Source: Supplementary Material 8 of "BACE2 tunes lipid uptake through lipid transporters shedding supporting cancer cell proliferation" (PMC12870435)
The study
The authors ask what the membrane protease BACE2 does in lipid handling in cultured human cells, including melanoma and pancreatic cancer lines and lung fibroblasts. They block it with the inhibitor 3I (DMSO as control) and measure proteins, lipids and lipid stores.

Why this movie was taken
It belongs to the live time-course imaging of lipid droplets. Cells were given BODIPY 500/510 C1,C12 (1 µg/mL, one hour before imaging, then washed). This green fluorescent fatty-acid analogue marks lipid droplets and membranes. Imaging was by spinning-disk confocal microscope, 20x dry objective, 488 nm laser. There is a single panel of 97 frames, with no printed clock, scale bar or label. The time course is described as lasting at least 48 h, but the frame interval is not given. The file does not say which cell line is shown (probably a melanoma line) or whether the cells received 3I or DMSO.

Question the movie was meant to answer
Does the amount or distribution of the lipid dye signal in the cells change over time, and if so, when and how?

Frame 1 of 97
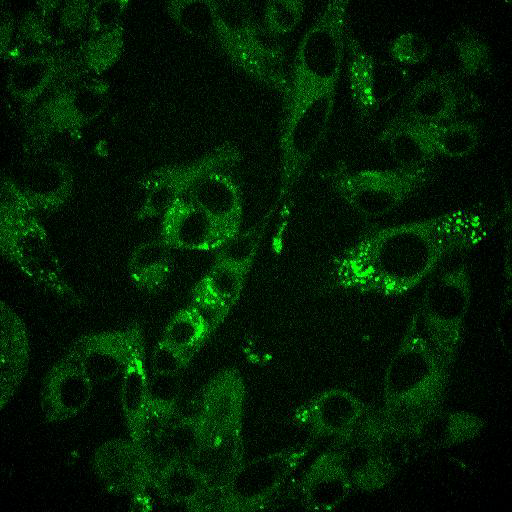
These are adherent human cells, probably a melanoma line, that have just taken up a pulse of a fluorescent fatty acid. Cells normally activate such a fatty acid by coupling it to CoA. They then build it into membrane phospholipids or, at the endoplasmic reticulum, into neutral lipids that bud off as lipid droplets. Lipolysis or lipophagy can later release it for oxidation or new membrane. Because the dye was washed out, the cells mostly redistribute a limited labelled pool, which division, efflux and bleaching can also dilute. The experiment asks whether that pool shifts over time and whether BACE2 activity matters, though we don't know if these cells received 3I or DMSO.

At this first time point the cells differ widely in how they hold lipid. Most carry diffuse BODIPY through the cytoplasm, consistent with ER and other internal membranes, while their nuclei exclude it. A minority already concentrate dye in puncta, most strikingly one large cell with dense clusters on both sides of its nucleus. The discrete round puncta are probably droplets; the merged patches hugging some nuclei could equally be Golgi or endolysosomes, since no second marker separates them. Many cells show few puncta, but a single optical section may miss droplets above or below it.

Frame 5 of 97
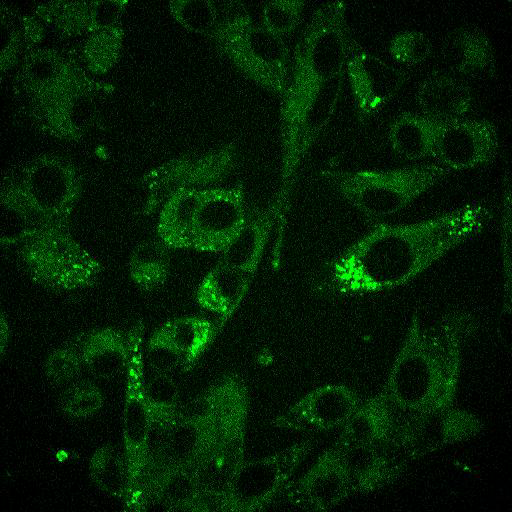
Over this interval the cells mostly move their labelled lipid around, some begin to lose visible stores, and one divides. At the left of the field, a cell with a clear interphase nucleus rounds up by frame 3, loses its smooth nuclear outline and shows a dark central bar, probably condensed chromosomes excluding dye. Two smaller rounded cells take its place by frame 5, so each daughter presumably inherits part of the diffuse BODIPY pool. Human mitosis typically takes about an hour, which fits a frame interval of roughly 30 minutes, as 97 frames over 48 h would suggest.

In the narrow spindle-shaped cell nearby, the patch capping the nucleus separates into distinct puncta strung along the process. That favours mobile droplets or endolysosomes over Golgi there, probably carried on microtubules. The large lipid-rich cell keeps both its clusters, while a cell at the left edge gathers puncta toward one end. Outside the lipid-rich cell, bright puncta already fall by about 30% with no dimming of the diffuse dye. Focus may contribute, but early droplet turnover or dispersal would fit.

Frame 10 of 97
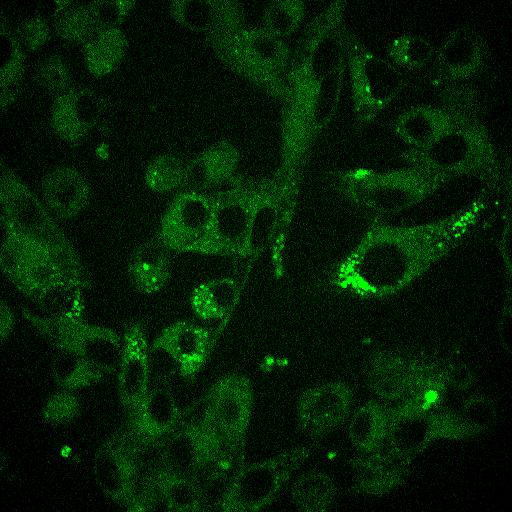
The cells outside the lipid-rich one keep losing bright lipid stores while rearranging what remains; they now show about half the bright puncta of frame 1, with the diffuse BODIPY pool unchanged. Plain bleaching would be expected to dim both, so droplet turnover or dispersal fits better. In two neighbouring cells near the centre, merged juxtanuclear patches break up into separate puncta; in one, the cluster also shifts around the nucleus. This favours droplets or endolysosomes over a continuous Golgi ribbon. A small rounded cell beside them shows a diffuse patch at frame 5 and a few bright foci again from frame 6. It carried foci at frame 3 too, so return to the section or reclustering is likelier than new storage.

Shape changes also carry the puncta along. The spindle cell shortens as its string of puncta packs above the nucleus, and the cell at the left edge extends with puncta at its advancing end. The lipid-rich cell retains both clusters. At lower right, a bright focus beside a large nucleus persists from frame 6 and stands out as that nuclear outline is lost by frame 10; this could be gathered lipid or an overlying fragment. Next to the cell at the left edge, a cell rounds up at 9 with a dark bar across it, probably a metaphase plate.

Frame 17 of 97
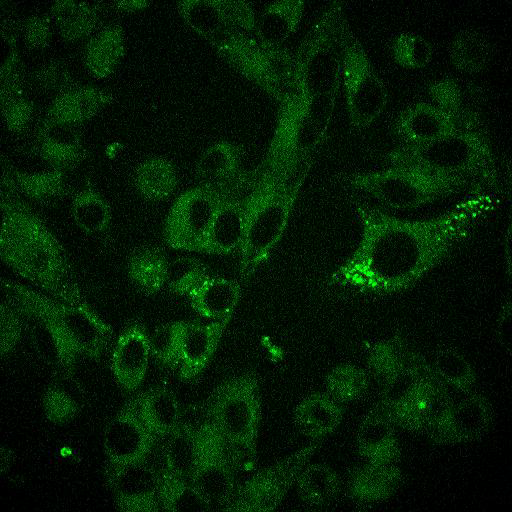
The lipid stores are becoming less compact and fewer in most cells, while the diffuse membrane-like BODIPY pool changes little. Outside the lipid-rich cell only about a third of the bright puncta seen at frame 1 remain. In the lipid-rich cell, the dense cluster beside the nucleus loosens into separable puncta and the far cluster spreads along its process, but its total punctate signal hardly changes, so this cell is dispersing rather than consuming its store. Around the two central nuclei, puncta become sparser and more perinuclear; the spindle cell shortens into an oval and its puncta disperse around the nucleus. Lipolysis could be returning dye to membranes. Bleaching alone should also dim the diffuse dye, but loss from the section remains possible.

Near the centre, a process carrying a string of puncta shortens over frames 10–13. The puncta draw back toward the cell body, then lie along its edge, suggesting that retraction moves the lipid.

The rounded cell at left divides: one sphere at frame 10 is replaced by two smaller cells at 11, and by 14 both have a clear nucleus. The bright focus at lower right shrinks to a dim remnant by 13–15 and brightens again by 17 without being lost, which fits one lasting body moving through the section.

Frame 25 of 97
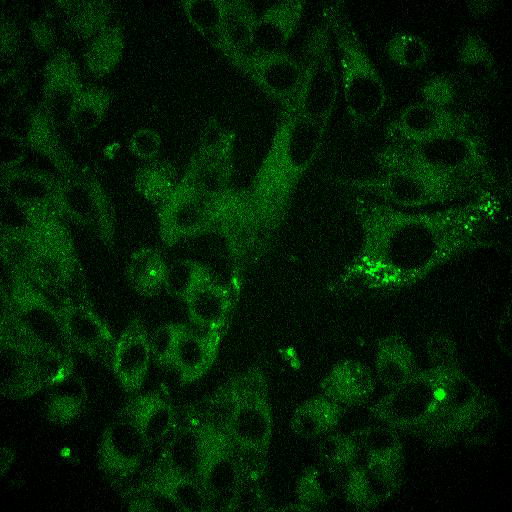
The cells keep relocating their stored lipid, while the diffuse BODIPY pool stays broadly similar. Outside the lipid-rich cell the early loss of bright puncta now slows: about a quarter of the frame-1 number remain, with little further change from about frame 18. In the upper of the two small central cells, puncta packed on one side of the nucleus spread around it by frame 20. By frames 24–25 the brightest foci lie along the pair's border with the cell-free gap, probably carried there by microtubule transport or cell reshaping. The lipid-rich cell keeps both stores, but the far one becomes sparser as its nucleus shifts toward that side, and its total punctate signal drops modestly. Lipolysis or dispersal could explain this, as could droplets leaving the optical section.

The long central cell loses its nuclear outline between frames 22 and 24 without rounding up, so the section probably now passes through cytoplasm above or below the nucleus rather than a mitotic cell.

The lower-right focus elongates, then becomes larger, rounder and brighter from frame 22. That supports a lasting body, perhaps a large droplet or an engulfed fragment.

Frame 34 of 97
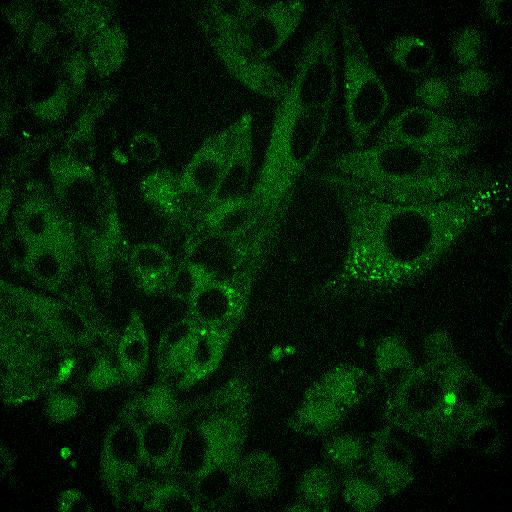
The lipid-rich cell is breaking its compact store into many small, separate puncta. Through frame 28 its cluster beside the nucleus is still dense; by frames 31–34 finer puncta spread through that side of the cytoplasm, while the far store extends along the process. About half of its brightest puncta are lost between 29 and 31, while the diffuse dye in the same cell does not dim. That makes bleaching alone unlikely. Outward transport of droplets or endolysosomes and lipolysis both fit, but so abrupt a step suggests that some also left the section, and neighbouring cells do not clearly gain dye.

In the central pair, puncta line the free edge through about frame 29. The upper cell then keeps a cluster beside its nucleus, while the lower retains few bright foci. The lower cell's round nuclear outline becomes a narrow dark slit at frame 34, possibly early mitosis or a section change.

At left, the very large smooth-edged body that has stayed at the edge of the view now shows more of its breadth, with a row of small puncta along its lower margin at 31–34, so its stores sit at the periphery rather than around a nucleus. The lower-right body persists, supporting a lasting structure.

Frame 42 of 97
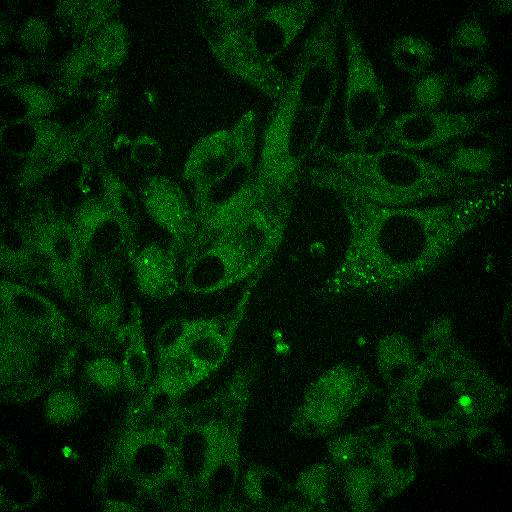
The central pair pulls apart, and the upper cell migrates away along the edge of the sheet with its lipid stores. The lower cell's dark slit reopens into an oval nucleus by frame 35 with no division, so a section change explains it better than mitosis. From frame 37 the upper cell's nucleus and puncta advance together along the free edge, away from the lower cell, while a neighbour's nucleus, visible beside it all along, stays behind and rounds out. By frames 41–42 a gap separates the pair; the lower cell keeps a thin process, probably a retraction tail, and regains foci beneath its nucleus. The moving nucleus becomes indistinct at 40–42 with a few puncta still around it, so stores travel with the cell and probably pass partly out of the section.

The lipid-rich cell continues to disperse its stores: the near puncta become finer and shift toward the cell's tip, and the far ones line up along the process. Their number of bright foci falls further while the cell's diffuse dye holds steady, which fits lipolysis or dispersal better than bleaching. The small rounded cell loses its nuclear outline yet keeps one focus, and the lower-right body persists, so some stores are long-lived.

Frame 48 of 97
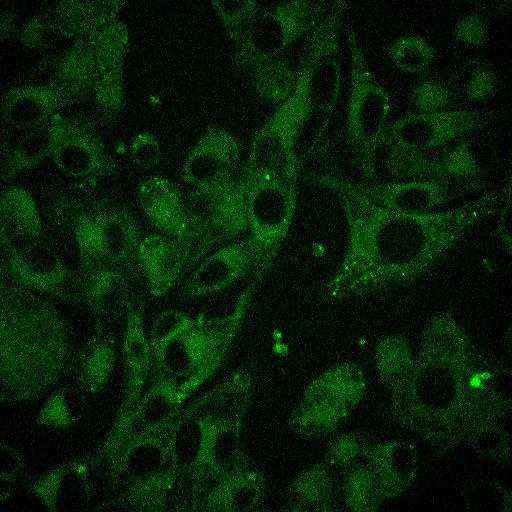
The lipid-rich cell continues to lose its prominent stores. Its near puncta become finer and line up toward the tip, while the far string, still dense at frame 45, is reduced to a few foci by frame 48. Slow lipolysis after the labelling pulse could do this, as could dispersal; the cell's diffuse dye dims only slightly, so bleaching is a weaker explanation, and neighbours show no matching gain.

Elsewhere, stores are relocated rather than clearly consumed. The upper cell of the separated pair has probably migrated into line with the long central cell: from frame 43 a round nucleus is sharp there, ringed by puncta around frame 45, in continuity with the nucleus that left the pair. One bright focus remains above it. In the lower cell of the pair, puncta beneath the nucleus gather at the cell's lower end from frame 45 as the cell reshapes.

Beside the narrow spindle cell at left, a clustered bright body appears at frame 44, peaks at 45–46 and is gone by 47. That is probably too abrupt for lipolysis, so a cluster or fragment crossing the section is likelier. The lower-right body shifts farther from its nucleus and shows a second lobe, but persists.

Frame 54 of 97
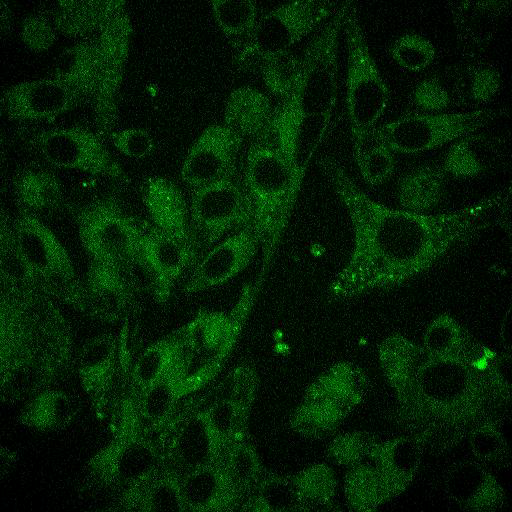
The lipid-rich cell regains only a little of its lost punctate signal, so most of its store is still missing from the section. Its near puncta are weakest around frame 49, then form brighter, chunkier foci at the tip by 53–54, while the far string reappears at 50–51 before thinning again. These reversals fit droplets or endolysosomes moving through the optical section, or fusion and reclustering. They are small beside the earlier fall, which position alone does not easily explain. The neighbour directly above this cell loses its nuclear outline from 51 and is a small sphere by 53–54, probably entering mitosis.

The cell that left the central pair moves on along the free edge, most clearly from frame 51. The single bright focus ahead of its nucleus is lost as several finer puncta appear behind it, suggesting that organelles rearrange as the nucleus travels. At upper left, a small rounded cell stretches into a spindle by 53–54 and its peripheral foci fade, probably through respreading.

Below, one nucleus of a closely packed pair becomes an irregular dark slit from frame 52. This could be early mitosis, a section change or a gap between cells; no division is resolved. The diffuse BODIPY pool changes little.

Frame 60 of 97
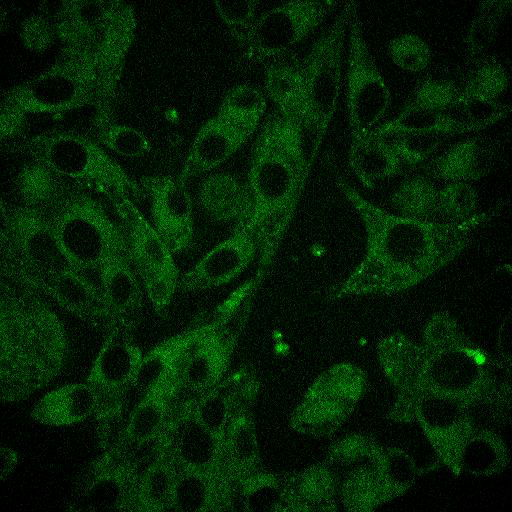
The cells keep reshaping and scattering their lipid stores, and two of them look mitotic. The neighbour above the lipid-rich cell stays a sphere without a nuclear outline through frame 59; at 60 a second small round cell stands beside it, probably its sister. Near the centre, another cell with a clear nucleus at 56 has a blurred one at 57 and is a sphere with no nucleus by 58–60. Nuclear envelope breakdown and mitotic rounding would explain both.

The lipid-rich cell holds chunky foci at its tip through about frame 55; by 58–60 they are finer as the tip narrows, while the far string almost vanishes at 58 and is visible again at 59–60. Its total punctate signal barely changes, so here the stores are mainly repositioned. In the cell that left the central pair, a bright focus above the nucleus at frame 56 gives way to several around it by 57–58, then few by 60, consistent with organelles spreading and leaving the section.

At left, a cell elongates and fine puncta line up along its edge by 58–60, probably following microtubules. The dark slit in the packed pair opens into an oval nucleus by frame 58, so that cell was not dividing. The lower-right body persists and ends up closer to its nucleus, supporting a structure within or attached to that cell.

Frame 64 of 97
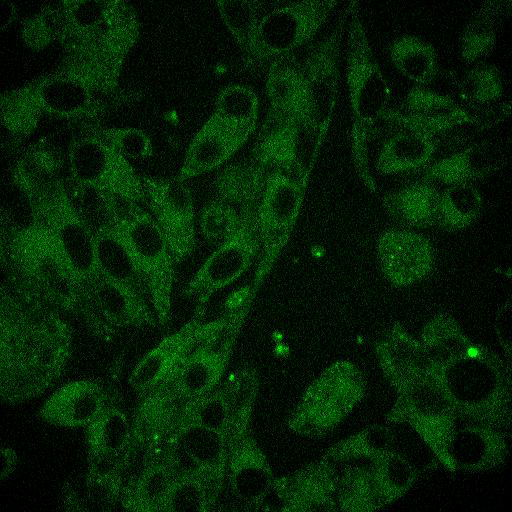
The lipid-rich cell abruptly withdraws its processes and rounds up, carrying its lipid stores inward. At frame 61 its nuclear outline is already fainter and bright puncta mark both retracting ends. By 62 the cell is compact, with foci mainly along one side, and by 63–64 they are scattered through a rounded body with no clear nucleus. Entry into mitosis is a good candidate: adhesions loosen, cortical actomyosin contracts and the nuclear envelope breaks down. However, no chromosome plate or daughters appear, so stress-induced detachment, or a section above the nucleus, remains possible. The puncta's brief prominence at 61 probably reflects packing into a thicker cell rather than new storage, and shows that some droplets or endolysosomes had survived the earlier thinning.

Next to it, the cell that had been a sphere is now two small cells, each with a clear nucleus at 62, so it probably divided. The rounded cell near the centre likewise gives way to two small blurred bodies at 64, probably another division.

At lower left, a small cell slides past its oval neighbour, leaving a faint remnant at frame 63, probably a retraction fibre. The lower-right body condenses from two lobes into one round focus by 64, through fusion or reorientation. The diffuse BODIPY pool changes little.

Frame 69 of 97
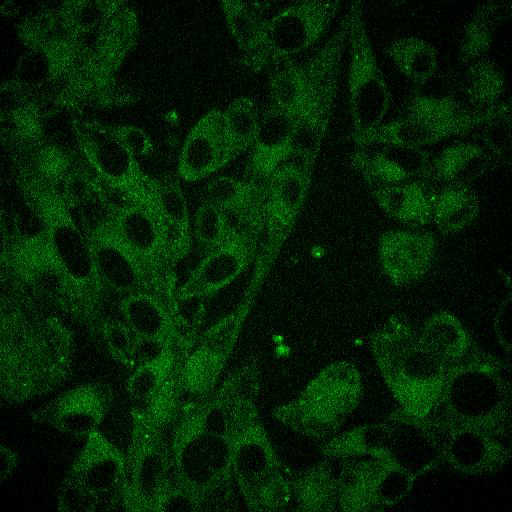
The cell that rounded up stays compact and without a clear nuclear outline, and its puncta become finer. It keeps a roughly square outline while its crisp foci give way to mottled signal, so few bright stores remain. No chromosome plate or daughters are seen yet. A rounded cell that has lost its nucleus but not respread fits slow or delayed mitosis at least as well as weakened adhesion. The oval cell nearby pushes out a blunt process by frame 69, suggesting it is spreading.

The long-lived body at lower right is elongated at frame 65 and abruptly shrinks to a faint dot at 66, which stays on the rim of the same large nucleus through 69. Lipolysis would probably be slower, so movement mostly out of the section is likelier; partial loss or expulsion is possible. A neighbouring nucleus with a bright rim appears by 68, consistent with cell movement there.

At lower left, a small cell caps its upper edge with puncta around frames 65–66, then loses most of them as it moves on. The diffuse BODIPY pool changes little.

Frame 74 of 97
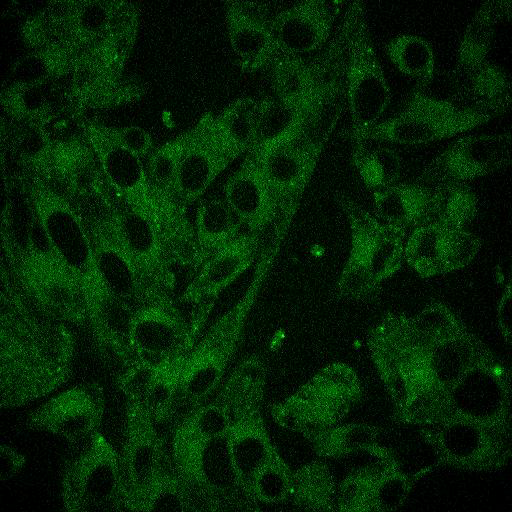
The square, compact cell in the cell-free gap divides, sharing its labelled lipid between two daughters. At frames 70–71 it becomes round, with a central dark bar that is probably a metaphase plate excluding BODIPY. By frame 72 two separate cells lie on either side of that plane, so anaphase and cytokinesis fit within about one interval. This is the lipid-rich cell, followed without a break since it rounded up at 61–62. It therefore spent about ten frames rounded, roughly 5 h if frames are 30 minutes apart, which is long for a human mitosis. The daughters then flatten and push out edges by 73–74, and dye-excluding areas, probably re-forming nuclei, appear inside them. Both carry diffuse dye and fine puncta, as expected if membranes and droplets are partitioned passively; division thus dilutes the lipid per cell without consuming it.

Near the centre, two small adjacent cells with clear nuclei by 70–72 occupy the place of the earlier rounded cell, which supports its division. The oval cell beside the gap remains undivided.

At lower right, a bright body appears beside a large nucleus by frame 72 and persists, perhaps the faint body returning to the section. Elsewhere the diffuse pool changes little.

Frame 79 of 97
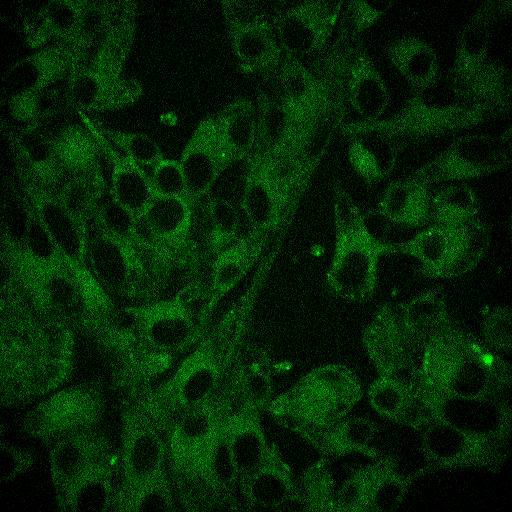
The daughters of the recent division are re-establishing interphase shape and spreading apart. From frame 75 the pair facing the cell-free gap, probably these two cells, is joined by a narrow cytoplasmic strand that lengthens as the left cell pulls away. By frames 77–79 that cell has a clear oval nucleus and a process reaching upward. The strand could be a persistent intercellular bridge or simply an adhesion being stretched; no midbody is resolved. Fine puncta edge the left cell by 79, so it retains some lipid stores after division.

In the crowded sheet, cells migrate until several nuclei lie close together, most clearly from frame 78. By 79 three have sharp BODIPY rims, and a thin process trails from this group. The rims suggest dye in perinuclear ER and nuclear membranes, made more distinct by rounding or a change of section, rather than new storage.

The lower-right body persists and gains a smaller companion by 79, probably through fragmentation or a neighbour entering the section. The overall diffuse pool changes little.

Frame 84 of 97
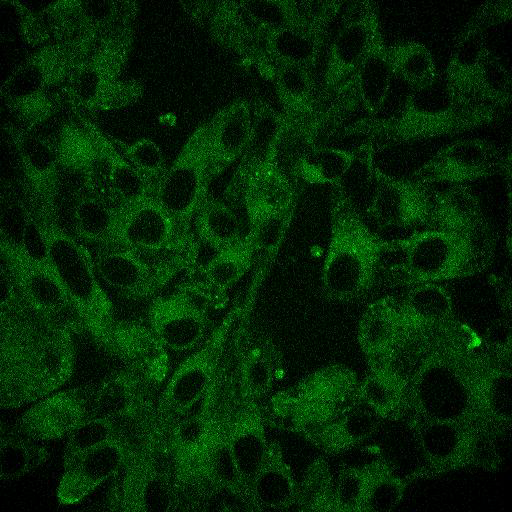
The crowded cells loosen their packing, and lipid stores travel with them. The tight group of rimmed nuclei spreads out from frame 81: the lower nucleus becomes bean-shaped and shifts away, while the one above seems to move into its place. A bright perinuclear focus stays with that upper nucleus, passing from its top to its side by frames 83–84. This fits a droplet or endolysosome held near perinuclear ER or microtubules, though rotation could contribute.

Near the free edge of this sheet, another cell brings puncta into view at 83 and shows several scattered foci by 84. Dispersal or movement into the section is likelier than new storage after washout.

In the gap, the left daughter's fine edge puncta fade while it keeps diffuse BODIPY; the connecting strand becomes less distinct, but separation isn't resolved. At lower right, the bright body and its companion form a lobed, then curved structure. That favours a deformable cluster or cell fragment over one round droplet. The overall diffuse pool changes little.

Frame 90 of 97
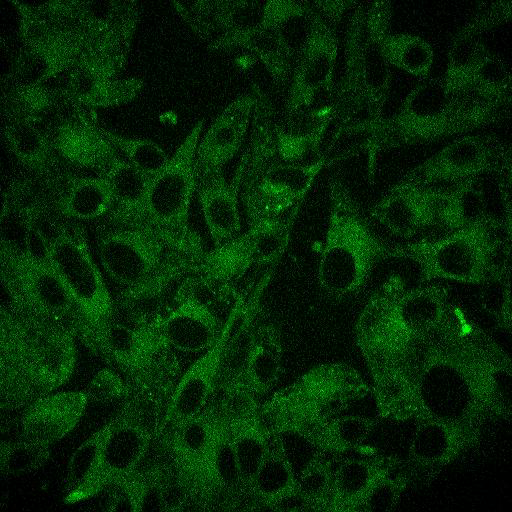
The crowded sheet keeps loosening and its cells elongate, while one lipid-storing cell gathers its puncta again. That cell, near the free edge, has scattered, faint foci through frame 87. From 88 it shows brighter ones, and by 90 a tight group beside a chunky BODIPY patch. With no dye added since the wash, clustering of droplets or endolysosomes, or their return to the section, is likelier than new storage.

Alongside it, the compact cell at the head of the gap slides against the sheet and draws out into a spindle along its edge. Its tip brightens at 88–89, probably where cytoplasm or stores pack into the narrowing process. Deeper in, cell-free slits open around a neighbouring cell, consistent with weakening contacts or contraction.

The two presumed daughters' nuclei move farther apart, but separation remains unresolved. A small lobed body below the gap is lost by 90, whereas the lower-right one persists as a rod with a rounded end, supporting a deformable fragment. The diffuse pool changes little.

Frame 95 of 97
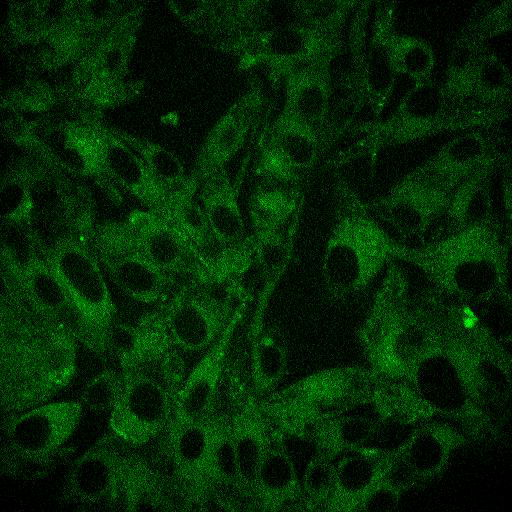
The crowded sheet keeps remodelling, now with one abrupt contraction. A cell with a pointed apex and large nucleus holds its shape through frame 92. At 93 the apex is gone and a dome-edged mass containing two nuclei lies below it. This probably reflects a released adhesion, with actomyosin pulling the cell back against a neighbour. A binucleate cell is possible, but no division was resolved. By 94 the mass is lobed, and by 95 it merges into the sheet with a brighter edge, consistent with respreading.

At left, the cell with the bright perinuclear focus migrates steadily away from this group, carrying a bright patch at its rear and leaving space behind.

The lipid-storing cell's tight puncta, still bright at 91, largely give way to a diffuse patch by 92, with only a few foci at 93–94. This further reversal supports movement through the section or dispersal over steady lipolysis. The lower-right rod folds into a compact cluster by 94, as a deformable body would. The diffuse pool changes little.

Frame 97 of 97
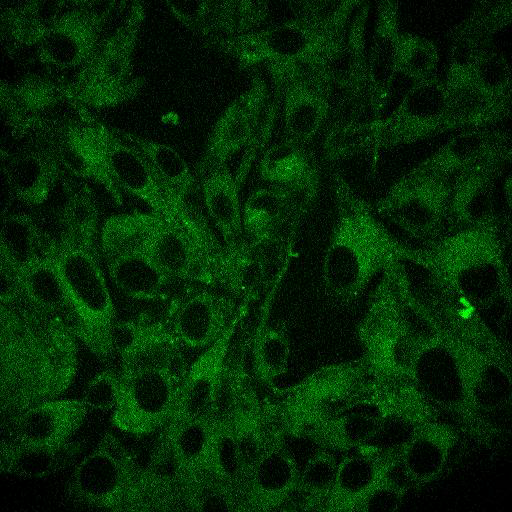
The binucleate mass and its neighbours keep remodelling as the movie ends. After merging into the sheet, the mass regains a smooth, dye-filled dome by frame 97 and loses the bright focus on its edge, which suggests repeated protrusion rather than simple respreading. Beside the gap, two bright juxtanuclear patches face each other across a dye-excluding space at frame 96. By 97 each lies beside a slit-like nucleus, and the lower patch has moved away. They are probably ER- or Golgi-rich cytoplasm in two adjacent cells; no chromosome plate was seen to support a division. The narrow process along the gap sprouts a short side spike at 97, perhaps a filopodium or retraction fibre.

The lower-right body straightens at 96 and bends by 97, still behaving as a deformable fragment.

At the end, most cells keep diffuse BODIPY, with few dense stores like those at the start. Redistribution and division are visible; net lipolysis and any BACE2 effect cannot be judged without the matched condition.

